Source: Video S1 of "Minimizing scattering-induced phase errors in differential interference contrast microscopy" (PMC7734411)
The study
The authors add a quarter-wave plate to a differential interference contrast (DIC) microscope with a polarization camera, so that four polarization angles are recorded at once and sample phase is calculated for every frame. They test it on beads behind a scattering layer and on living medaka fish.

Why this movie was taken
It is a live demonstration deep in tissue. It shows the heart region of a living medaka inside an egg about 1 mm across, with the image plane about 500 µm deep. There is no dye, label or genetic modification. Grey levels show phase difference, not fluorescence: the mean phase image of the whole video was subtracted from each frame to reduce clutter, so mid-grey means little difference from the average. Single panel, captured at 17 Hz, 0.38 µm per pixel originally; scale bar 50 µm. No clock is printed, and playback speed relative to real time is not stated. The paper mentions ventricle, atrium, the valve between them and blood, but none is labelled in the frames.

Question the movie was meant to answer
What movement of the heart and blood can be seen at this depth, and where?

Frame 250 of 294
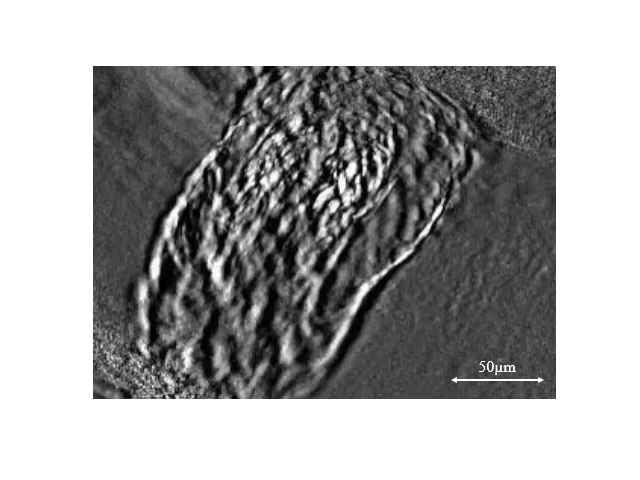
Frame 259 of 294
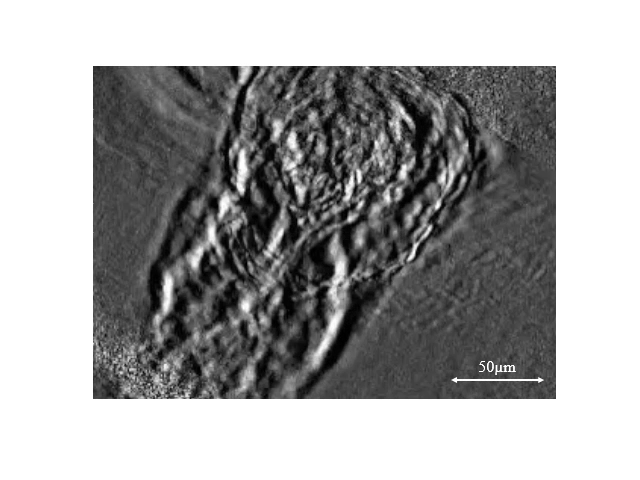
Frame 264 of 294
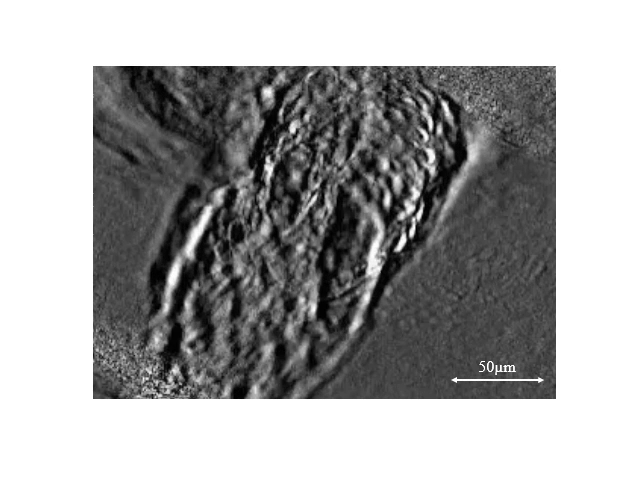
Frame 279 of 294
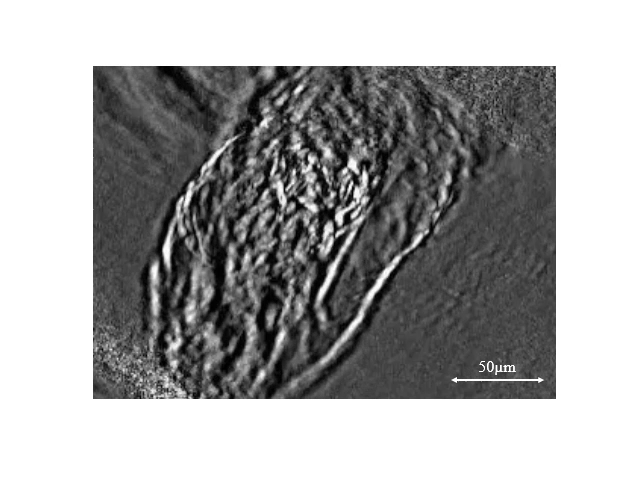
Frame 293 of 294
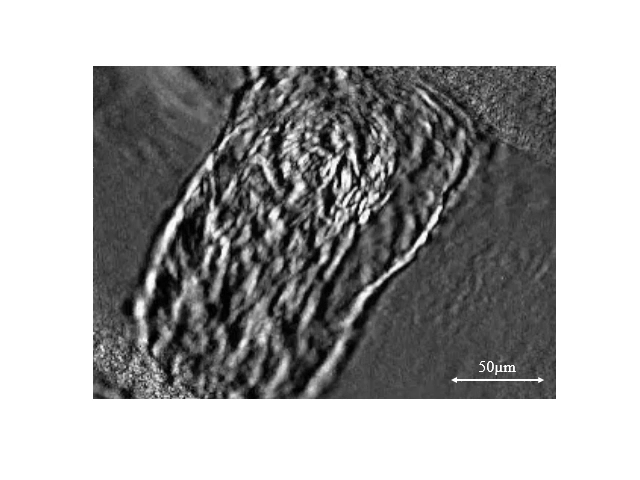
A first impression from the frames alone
The junction is pulled about 30 µm toward the ventricle while the atrium unfolds. Seen: as the ventricular flanks draw in, the bundled folds at the junction shift toward the ventricle by about 30 µm. At the same time the atrial flanks swell into smooth curves. The same sequence recurs around frames 70-74, 113-117 and 222-226. Known: in adult vertebrate hearts, descent of the atrioventricular plane helps draw blood into the atria. Inference: this embryonic heart may already use ventricular shortening as a suction stroke for the atrium, before mature valves form. The background does not mention this. Venous pressure alone, or the heart rocking out of plane, could look the same.

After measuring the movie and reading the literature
Heart junction slides toward ventricle as atrium refills
In all 5 beats measured in one unlabelled medaka embryo heart, the wall between the two chambers moved toward the ventricle (about 20-36 µm on its clearer side) while the atrium widened again, but the film cannot tell whether the ventricle pulls the atrium open or the atrium simply relaxes and fills.

The decisive tests cannot be run on this movie. It has no beat without ventricular contraction, no pressure or volume, and one focal plane. What follows concerns one heart and five measured beats.

The first reader saw the atrioventricular junction of a medaka embryo heart move about 30 µm toward the ventricle while the atrium reopened, and suggested that the ventricle sucks the atrium open. The motion is real; the suction is not demonstrated.

The source figure places the atrium at the bottom, the ventricle at the top and a valve between them. I removed repeated frames and set aside jump cuts, which make a steady beat of roughly 42 per minute look irregular. In 5 of 5 beats the atrium narrows from about 113 to 80 µm near the junction and then widens, while the right junction wall climbs toward the ventricle in the same samples. Its inner tip travels about 36 µm by eye in 3 of 3 beats inspected. Patch tracking averaged over the five beats gives 20-29 µm along the heart for three right-wall points, with 16-28 µm of outward swing. Other points disagree: 10 µm on the right, 20 and 2 µm on the left, and scattered values in the folds. 'About 30 µm' is fair for the clearer right side only.

Timing fits a link with ventricular contraction: 70-90% of the lost width is back by about its end. But the inlet end behaves differently. It springs back, slips in mid-contraction, and completes its widening later. After contraction, blood texture continues toward the ventricle in 48 of 48 beat-averaged estimates. Inflow therefore does not depend on ventricular shortening, though shortening could assist. I favour atrial relaxation with venous inflow as the main driver, at about even odds; the inlet wall's setback is not explained by it.

Leakage back through the junction would also widen the atrium at this moment, as an earlier study reports in regurgitating medaka. Flow during contraction was too fast here to test this. Rotation through the focal plane could account for part of the travel.

The paper says that chamber and valve movement are visible and labels the valve, but measures neither. Junction displacement coupled to stroke volume is known in mature mammals, and canal motion in fish embryos. What remains new is a small measurement: junction travel, and different time courses at the two ends of one embryonic atrium. The other two movies cannot test it. Faster volumetric recording with the ventricle uncoupled would.

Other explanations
The probabilities below are for the main cause of the systolic atrial refill, together with the 50% above.
1. Ventricular suction stroke (about 20%). For: 5 of 5 beats with simultaneous timing; 70-90% of near-junction width back by +5 to +8. Against: inlet wall does not follow the same course; forward streaming continues afterwards. No causal test.
2. Backflow through a leaky junction (about 15%). For: PMC3936829 reports atrial expansion at the onset of ventricular contraction in regurgitating medaka. Against: leaflet-like folds are seen and labelled as valve. Flow during ventricular contraction was decorrelated or at the search limit, so this is untested.
3. Rotation or rocking through the focal plane (about 12%). For: one section, uneven left/right travel, low correlation at later steps. Against: right-wall patches tracked at 0.60-0.84 over the first four steps. Not excluded.
4. Subtraction ghost, repeated frames or splices (under 3%). Ghost outline avoided by tracking bright moving walls; repeats removed; the measured refill steps lie outside the cuts.

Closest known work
Nearest opened: PMC3936829 (passages): stage 34 medaka, diameters of ventricle, atrium and canal through a beat, atrial expansion at onset of ventricular contraction in regurgitating embryos. Left as new here: only a measurement of junction travel along the heart and the different time courses of the junction and inlet ends, in one heart. PMC3751826 (passages): zebrafish moving-wall flow model, peristaltic atrium, oscillating canal, backflow that declines with age. PMC7052588 (passages): swine, junction-plane displacement coupled to stroke volume, same kind of motion in mature mammals. PMC5946799 (passages): 3D flow in a zebrafish atrium; no junction tracking in those passages. PMC12241113 (abstract only): human left atrial stretch attributed to descent of the mitral annulus. Ten searches found no statement of a suction stroke in a fish embryo; titles and openings only, so a limited search.

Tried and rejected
Thresholded outlines: dropped because mean subtraction leaves a fixed ghost. Right-wall width tracks at 50 and 130 px jumped between walls; only the left wall at 50 px was kept. Automatic junction position locks onto other lines once the wall has passed, from about +5 or +6, and is unused there. Blood tracking during atrial and ventricular contraction decorrelated or hit the limit. Early beats at 50 and 134 are cuts, not arrhythmia or block. A fixed outer border, suggested in my first draft, is withdrawn as unmeasured.

